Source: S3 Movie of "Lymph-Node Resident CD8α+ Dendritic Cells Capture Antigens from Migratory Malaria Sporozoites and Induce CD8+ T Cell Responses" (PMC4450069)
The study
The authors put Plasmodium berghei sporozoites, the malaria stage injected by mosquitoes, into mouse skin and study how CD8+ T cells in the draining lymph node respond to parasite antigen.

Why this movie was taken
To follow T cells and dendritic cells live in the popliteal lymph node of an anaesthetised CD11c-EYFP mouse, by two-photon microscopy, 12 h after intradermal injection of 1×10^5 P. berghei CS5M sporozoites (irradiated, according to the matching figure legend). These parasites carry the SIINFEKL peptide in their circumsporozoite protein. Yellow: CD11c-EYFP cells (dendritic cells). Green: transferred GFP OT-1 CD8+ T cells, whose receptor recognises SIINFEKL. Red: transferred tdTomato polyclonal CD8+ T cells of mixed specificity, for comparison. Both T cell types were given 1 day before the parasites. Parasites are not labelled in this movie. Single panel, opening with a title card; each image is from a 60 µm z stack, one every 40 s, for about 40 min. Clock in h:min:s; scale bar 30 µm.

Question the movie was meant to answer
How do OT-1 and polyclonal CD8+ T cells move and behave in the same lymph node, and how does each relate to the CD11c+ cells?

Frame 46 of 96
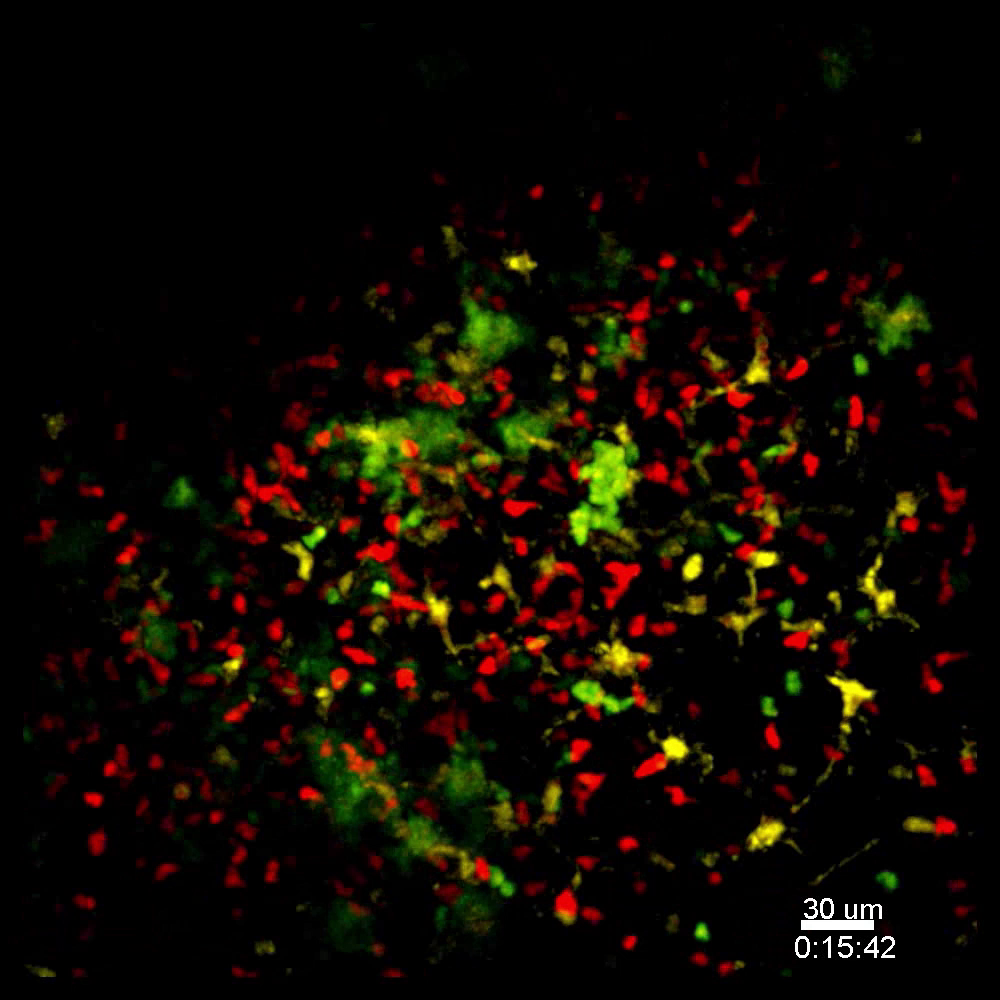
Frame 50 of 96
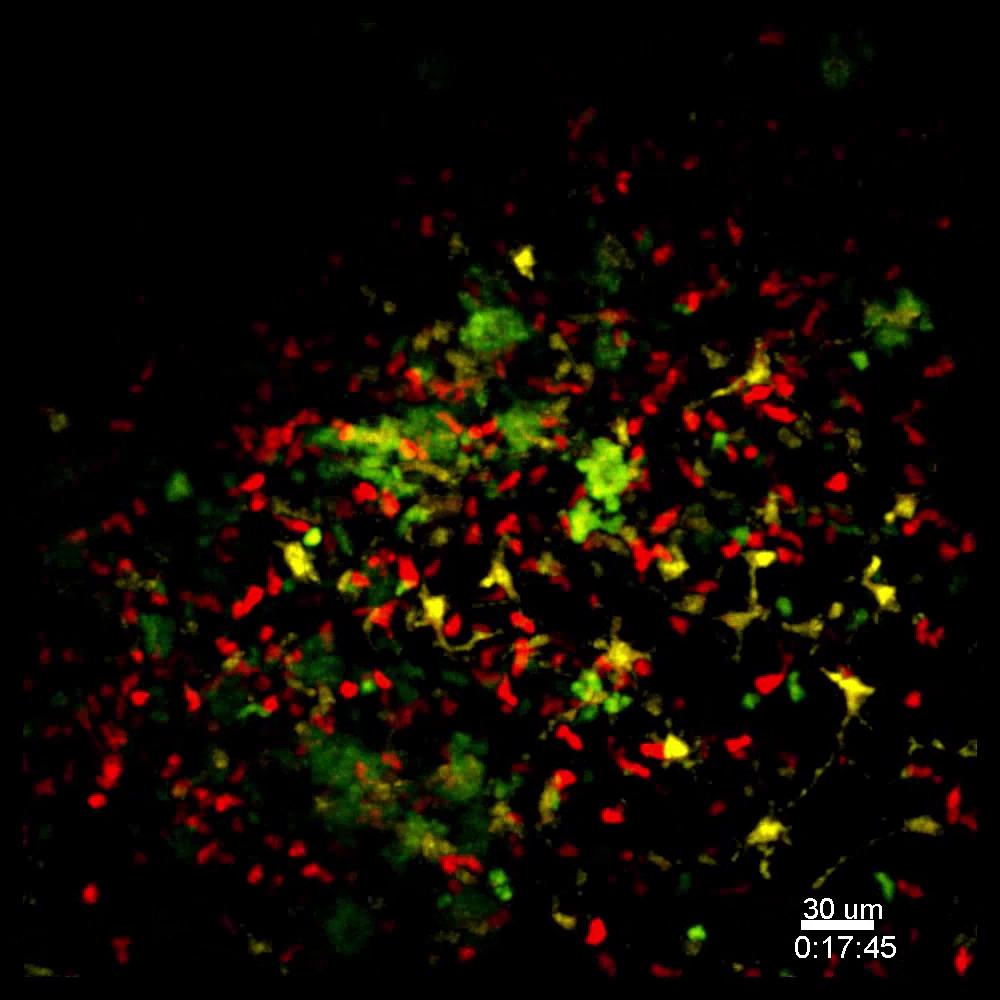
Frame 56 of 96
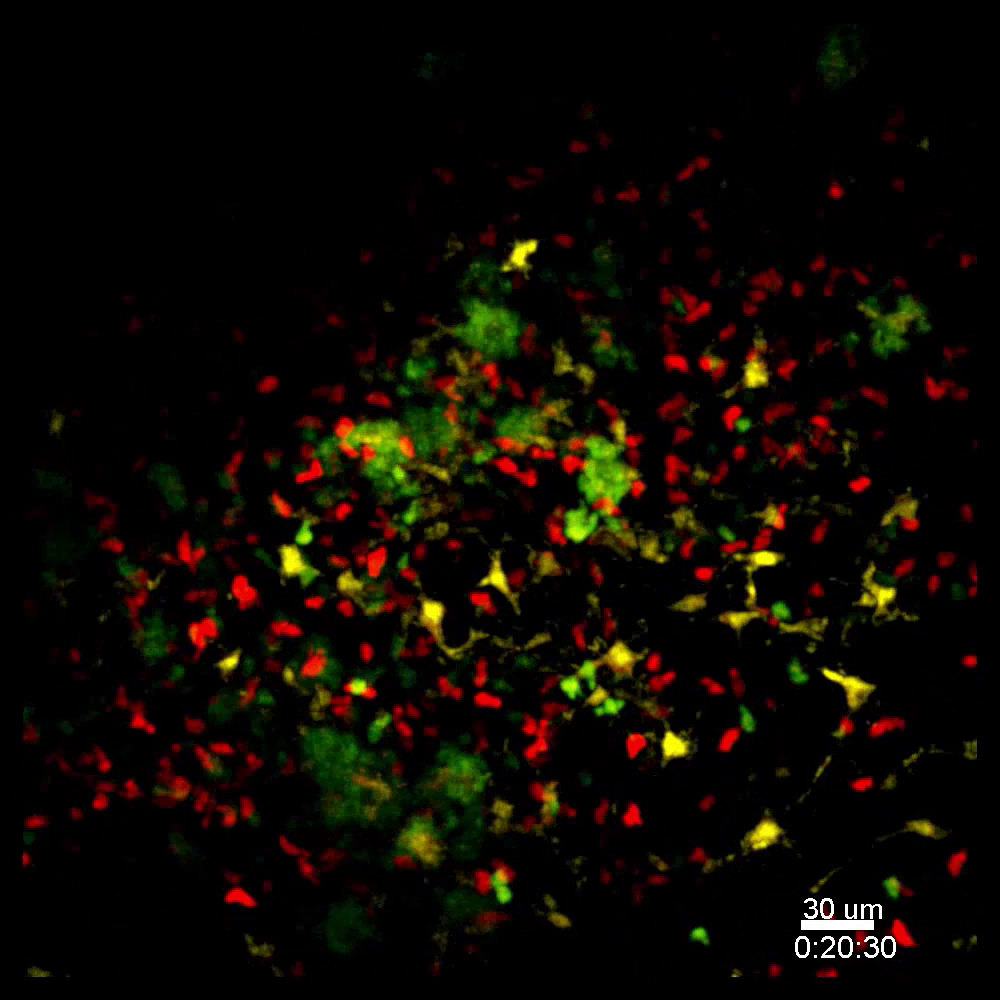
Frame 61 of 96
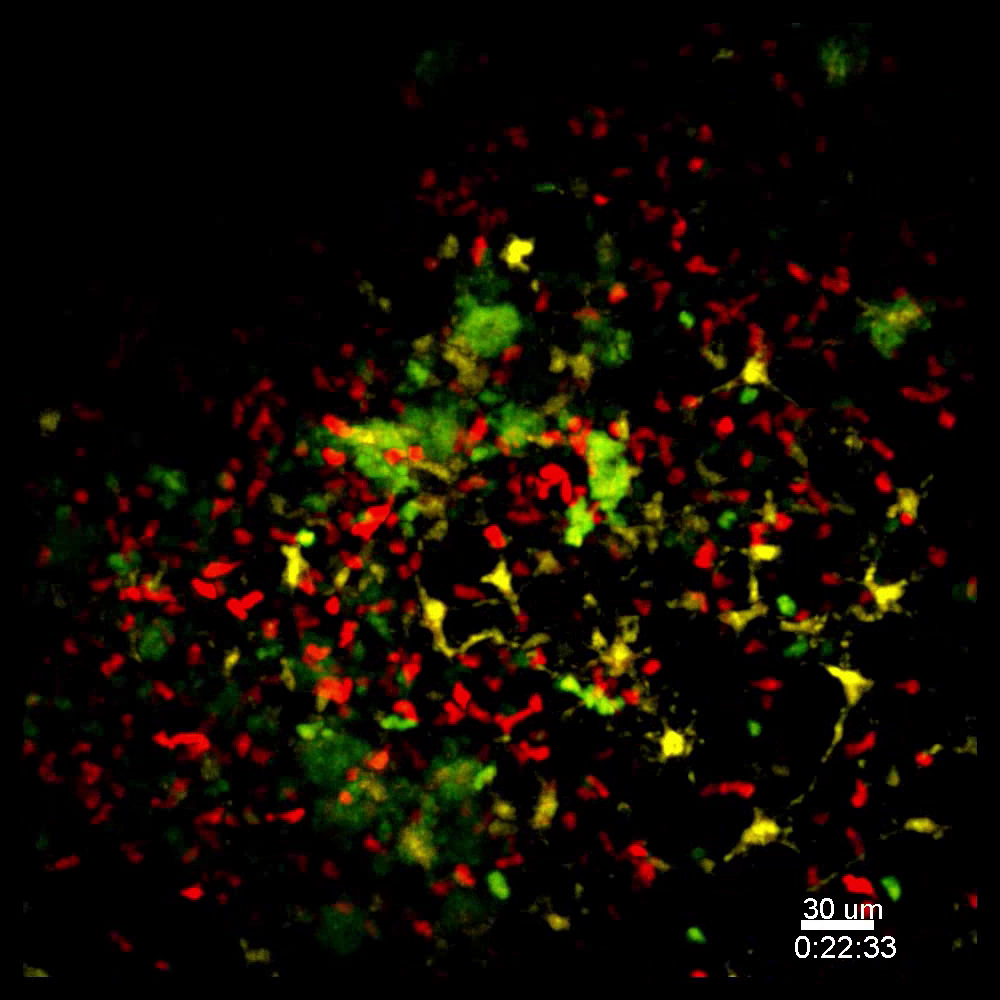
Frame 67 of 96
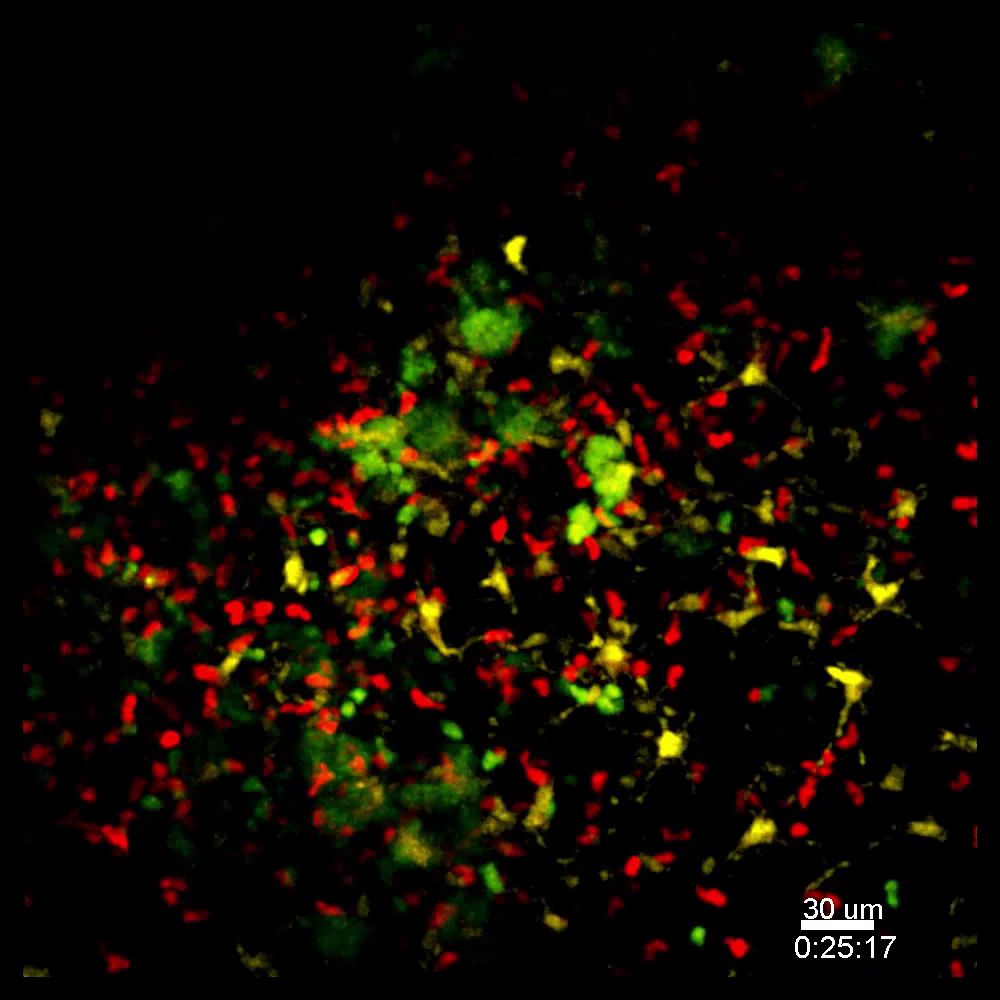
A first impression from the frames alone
A new OT-1 cluster appears to assemble during the movie. Seen: faint signal becomes a patch of about 10 µm by 20 min, a lobed rosette by 27 min, and a dense group of about 20 µm by 31 min that lasts to the end. Most other clusters already exist at time zero, so this may be the only recorded onset of clustering. Inference: OT-1 cells are recruited stepwise to a presenting cell, possibly with help from chemokine released by the first arrivals. Slow depth drift is the main rival.

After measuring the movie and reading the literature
A T cell knot appears: gathering or drift?
In a mouse lymph node 12 hours after malaria parasites were injected, one knot of parasite-reactive T cells appears and widens to about 15-18 micrometres during the movie, but the tissue shifted relative to the microscope at the same time, so the movie cannot show whether cells gathered there or a knot already present came into view.

The decisive test cannot be run: the movie is a flat projection without depth. Of the tests that could be run, two failed to support gathering and one came out against it.

What is seen is one green patch. The place is almost dark for ten minutes, holds one or two OT-1 cells from about 10-11 min, is lobed by 25 min and dense by 31 min, and lasts to the end. Mean green rises 8.5-fold and area reaches about 190-300 µm2, a disc roughly 15-19 µm wide.

It is not the only patch to appear. Of 11 cluster regions measured, three including this one rise over threefold, one more doubles and one falls to a quarter. Red and yellow signals also rise on the left and fall at upper right, so the tissue tilted or shifted in depth.

Against gathering: no cell could be followed all the way in. One came from 19 to 13 µm and was lost; another waited 14-19 µm away and never joined. The growth curve tracks the top-right cluster and the lower-left red signal. I first argued that a spot bright before it is wide must be gathering; a simulated ready-made cluster crossing the slab edge does the same. Landmark persistence over the whole movie, 12 of 19, is no better than in other regions. Two of four neighbouring clusters changed by about 40%, in opposite directions.

For gathering: during the growth, only 2 of 19 dendritic landmarks within 60 µm are new, against 10 of 14 and 9 of 14 where the field clearly shifts. The ring around the patch stays constant. Lobes appear at separate places and times. But a 10-15 µm depth shift would predict only about 3-5 new landmarks of 19, so this is weak.

I lean slightly to local build-up, 48%, with 42% for depth or tilt. Recruitment to a presenting cell and chemokine help are untested.

The paper shows fixed clusters by 8 h, larger and more numerous by 16 h, none without the peptide, cluster-associated dendritic cells at 24 h, and live speed and confinement only. Growth at 12 h is therefore expected. Chemokine-guided CD8+ recruitment is already known, as reviewed in PMC7669268. What could be new is one founding event on film, in one node. The other two movies carry no T cells.

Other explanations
(a) Tilt or slow depth shift brings a ready-made cluster through the slab face, about 42%. FOR: upper-left red 2.3 to 5.9 and green 0.7 to 2.7 while upper-right red falls 15.9 to 11.0; CD11c signal x2.6-3.0 at left and x0.18 at far right, x1.24 in the tile round the cluster; 3 other cluster regions rise at least twofold and 1 falls to a quarter; top-right half-maximum area rises 27-34 to 186 µm2, like this one; time courses match; edge-entry simulation reproduces the order. AGAINST: few new landmarks nearby, 2 of 19; but a 10-15 µm shift in a 60 µm slab would predict only about 3-5 of 19 (inference), so the test is weak. Over the whole movie, 12 of 19 landmarks persisted near the cluster, against 13 of 23 (mid right), 4 of 6 (left), 5 of 7 (lower left) and 4 of 10 (far right), so persistence alone does not discriminate. (b) Mixed: some cells join and the group also comes into better view, about 8%. (c) Overlap of red cells or yellow signal: it disturbs single frames (t24-27), but the patch is green-dominant when red cells leave (t29-37); about 2%. (d) Cell division: too fast for T cells (established knowledge); negligible.

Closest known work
Nearest opened: PMC4450069 (source): the same OT-1 clusters, larger and more numerous between 8 and 16 h in fixed nodes. Left as new, if real: one cluster followed live from one or two cells. PMC7669268 (passages opened): effector cytotoxic T cells recruit one another by CCL3/CCL4 to tumour targets; it cites lymph node work in which naive CD8+ cells follow CCR5 ligands to dendritic cells (Castellino 2006, Hugues 2007, Hickman 2011) and CD8 clusters round malaria-infected hepatocytes needing GPCR signalling (Cockburn 2013); those were not opened. Same idea of recruitment; differs in cell state and tissue, and there the chemokine was tested. PMC6743022 (passages opened): P14 CD8+ clusters occasionally seen at 72 h in virus-infected nodes; no onset in the passages read. PMC2700268 (opened, word searches gave no match). PMC8442869 (abstract only): memory CD8 cells making CCL3, CCL4, XCL1 and arresting in splenic monocyte clusters.

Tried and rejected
Against or neutral: area growth as proof of assembly (top-right cluster does the same); bright-before-wide order as proof (edge-entry simulation does the same; one simulated cluster, assumed cell size and blur); time-course independence (matches field change); whole-movie landmark persistence (12/19 is no better than 13/23, 4/6 and 5/7 elsewhere); tile correlation of CD11c (0.73 near the cluster, 0.51-0.92 elsewhere, not informative); 'only recorded onset'; automatic spot detection for arrivals (tracks broken by crossing red cells); area jump at t27-29 as multi-cell arrival (red cells covered the spot at t24-27). Local red-cell brightness is flat (107 to 97-119), but it hardly varies elsewhere either. No splice found.

